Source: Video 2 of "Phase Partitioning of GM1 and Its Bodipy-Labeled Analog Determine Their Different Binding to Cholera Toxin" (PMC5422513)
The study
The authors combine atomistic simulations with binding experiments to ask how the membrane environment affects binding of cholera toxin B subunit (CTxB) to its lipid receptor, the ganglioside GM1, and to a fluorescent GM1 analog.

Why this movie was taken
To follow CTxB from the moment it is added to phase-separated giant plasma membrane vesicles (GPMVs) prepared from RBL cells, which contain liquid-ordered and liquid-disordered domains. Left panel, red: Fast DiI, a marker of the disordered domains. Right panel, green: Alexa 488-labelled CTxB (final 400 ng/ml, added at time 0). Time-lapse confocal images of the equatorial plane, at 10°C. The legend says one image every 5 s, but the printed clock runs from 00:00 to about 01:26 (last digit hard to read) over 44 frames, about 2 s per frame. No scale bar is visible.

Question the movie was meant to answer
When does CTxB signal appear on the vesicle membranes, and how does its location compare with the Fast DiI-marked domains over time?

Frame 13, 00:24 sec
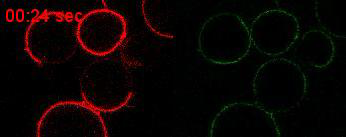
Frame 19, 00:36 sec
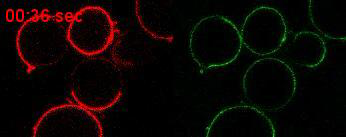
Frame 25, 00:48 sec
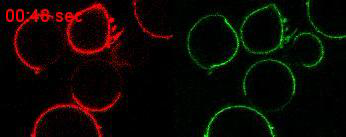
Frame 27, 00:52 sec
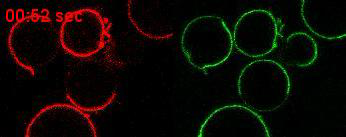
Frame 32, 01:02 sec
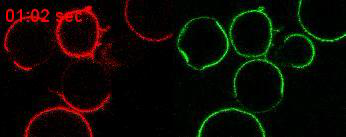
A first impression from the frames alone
DiI-rich membrane binds CTxB strongly when it is the whole visible vesicle, but weakly when it shares a vesicle with Lo membrane. Seen: the almost uniformly DiI-marked vesicles end about as toxin-bright as the Lo arcs, while the central Ld cap stays near 0.3 of its own Lo arc. The same Ld marker therefore predicts two very different toxin levels. Known: CTxB is pentavalent and can gather GM1 and shift its partitioning. Inference: an Ld domain may lose GM1 or toxin to a neighbouring Lo sink, whereas a one-phase vesicle keeps its receptors. If so, the apparent Lo preference is redistribution within one vesicle rather than an inability of disordered membrane to bind. Alternatives are more GM1 in those vesicles, a mixed single phase, or hidden Lo domains outside the plane.

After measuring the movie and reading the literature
Uniform vesicles bind toxin like ordered patches
In one movie, three vesicles that looked evenly marked by a disordered-membrane dye took up cholera toxin about as fast as ordered patches elsewhere, while disordered patches on three two-phase vesicles took up roughly 10, 30 and 75 percent as much, so the dye alone does not predict toxin binding; the cause is untested.

The tests that would settle the cause could not be run: there is no z-stack, no ordered-phase marker and no GM1 measurement. The one balance test available came out only partly in favour.

Cholera toxin B binds the lipid GM1 and usually marks liquid-ordered (Lo) membrane. The first reader noticed that vesicles evenly labelled by the disordered-phase (Ld) dye become as toxin-bright as Lo arcs, while the central vesicle's Ld cap stays dim.

What is seen: 3 of 3 uniform-looking vesicles reach 48-62 units, 3 of 3 Lo arcs 52-65, and the central Ld cap 15, or 0.29 of its own Lo arc. Saturation, frozen frames and bleed-through do not explain this, nor does the 1.1-1.2 fold orientation effect. But the left vesicle, also two-phase, has an Ld cap with normal dye that binds 0.76±0.08 of the uniform-vesicle mean, equal to one of the three uniform vesicles; the central cap binds 0.28 and a small oblique one 0.12. The two-class contrast is therefore too simple.

What is inferred: GM1 probably gathers in Lo where Lo exists and stays spread out where it does not. All 3 Ld caps are below the one-phase mean, and the paper's own liposomes show that Ld-only and Lo-only membranes bind alike (Bmax 98% and 100%). Against this, area-averaged toxin on two-phase vesicles is also below the one-phase mean in 3 of 3, lowest in the central one (0.67-0.71), so differing receptor content probably contributes. The uniform vesicles may be mixed rather than Ld: RBL vesicles vary by 5-15°C in mixing temperature. Dye intensity cannot tell, as two uniform vesicles exceed and one falls below pure Ld caps. Hidden Lo is possible, since a bright patch enters the left vesicle's Ld arc late in the movie.

The central deficit is present at first measurable signal (0.36 of Lo) and changes little, so slow draining by toxin is not needed. In the GUV movie Ld toxin falls by about 30%, but the Lo gain covers only part of the loss, so transfer is not shown.

Fig. 3B shows the same field, bright uniform vesicles included, without comment in the passages read. The idea is known: a review reports that monovalent toxin binds both GPMV phases equally. What remains new is a six-vesicle side-by-side example. Z-stacks, an Lo marker and monovalent toxin would decide it.

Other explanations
1. B, D or E are mixed single-phase, not Ld (about 50% for at least one; overlaps with the main explanation). For: E's low DiI; spread of mixing temperatures. Against: B and D carry more DiI than pure Ld caps, though loading may vary. Untested.
2. Different GM1 or toxin load per vesicle (about 30% as main cause). For: B and D exceed all area averages of two-phase vesicles, C lowest. Against: one-phase levels do not exceed Lo arcs overall. GM1 not measured.
3. Hidden Lo out of plane (about 25% for at least one). For: A shows a toxin-bright, DiI-poor patch entering its Ld arc about frame 27-29, and A's Ld is fairly bright beside Lo. Against: 1 of 1 rotating GUV keeps dim Ld as its Lo leaves the plane. Only equators were imaged.
4. Transport-limited arrival (about 10%). Against: F (radius 16 px) Lo 61, D (radius 34 px) 62, no 1/radius trend.
5. Artefact: crosstalk, saturation, polarisation (under 5%).
6. Small sample: 3 against 3, and A's Ld overlaps E.

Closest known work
Nearest: PMC5422513 (source, opened): same principle in separate Ld and Lo liposomes, ELISA at 23°C. Left as new: the side-by-side contrast in one GPMV field, and the wide spread among Ld caps.
PMC8402489 (opened, passages): CTxB review; monovalent CTxB binds ordered and disordered GPMV phases equally, pentavalent sorts to ordered and can trigger domains near demixing. Same idea as the first reader's inference. Its primary study was not retrieved.
PMC4569273 (opened, passages): RBL-2H3 GPMVs, uniform and phase-separated vesicles in one field. Toxin not found in the passages. Note: in its Fig. 1 example all vesicles were phase-separated at 8 and 16°C, which weakens 'mixed at 10°C' unless this batch had the lower mean (about 15°C) quoted by the source.
PMC8071800 (opened, passages): Gb3 and Shiga toxin redistribution; analogous, different toxin.

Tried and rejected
- Area balance first compared C at ±3 px with B, D, E at ±4 px; wrong. Redone at ±3, 4 and 5 px: C is 0.67-0.71 of the one-phase mean, not near-equal.
- GUV Ld-to-Lo transfer: Ld toxin falls about 30% from its peak at constant DiI in 2 of 2 GUVs. Mass balance in the 1 GUV with a steady domain does not close: from about frame 17 to 43 the Ld share falls 3.8 while the Lo share rises 1.1 and the total falls about 9%. The other GUV rotates, so it cannot be balanced. Transfer is at most part of it; bleaching or loss is not excluded. Dropped as support.
- First ridge-maximum profile failed on teardrop-shaped B; replaced. A check crashed on masked pixels.
- A after about frame 32 leaves the field.
- Slow toxin-driven depletion in C: no start at equality.
- Phase of E from DiI: undecidable.
- Movie 1 before frame 13: focus and position jump at frame 11.

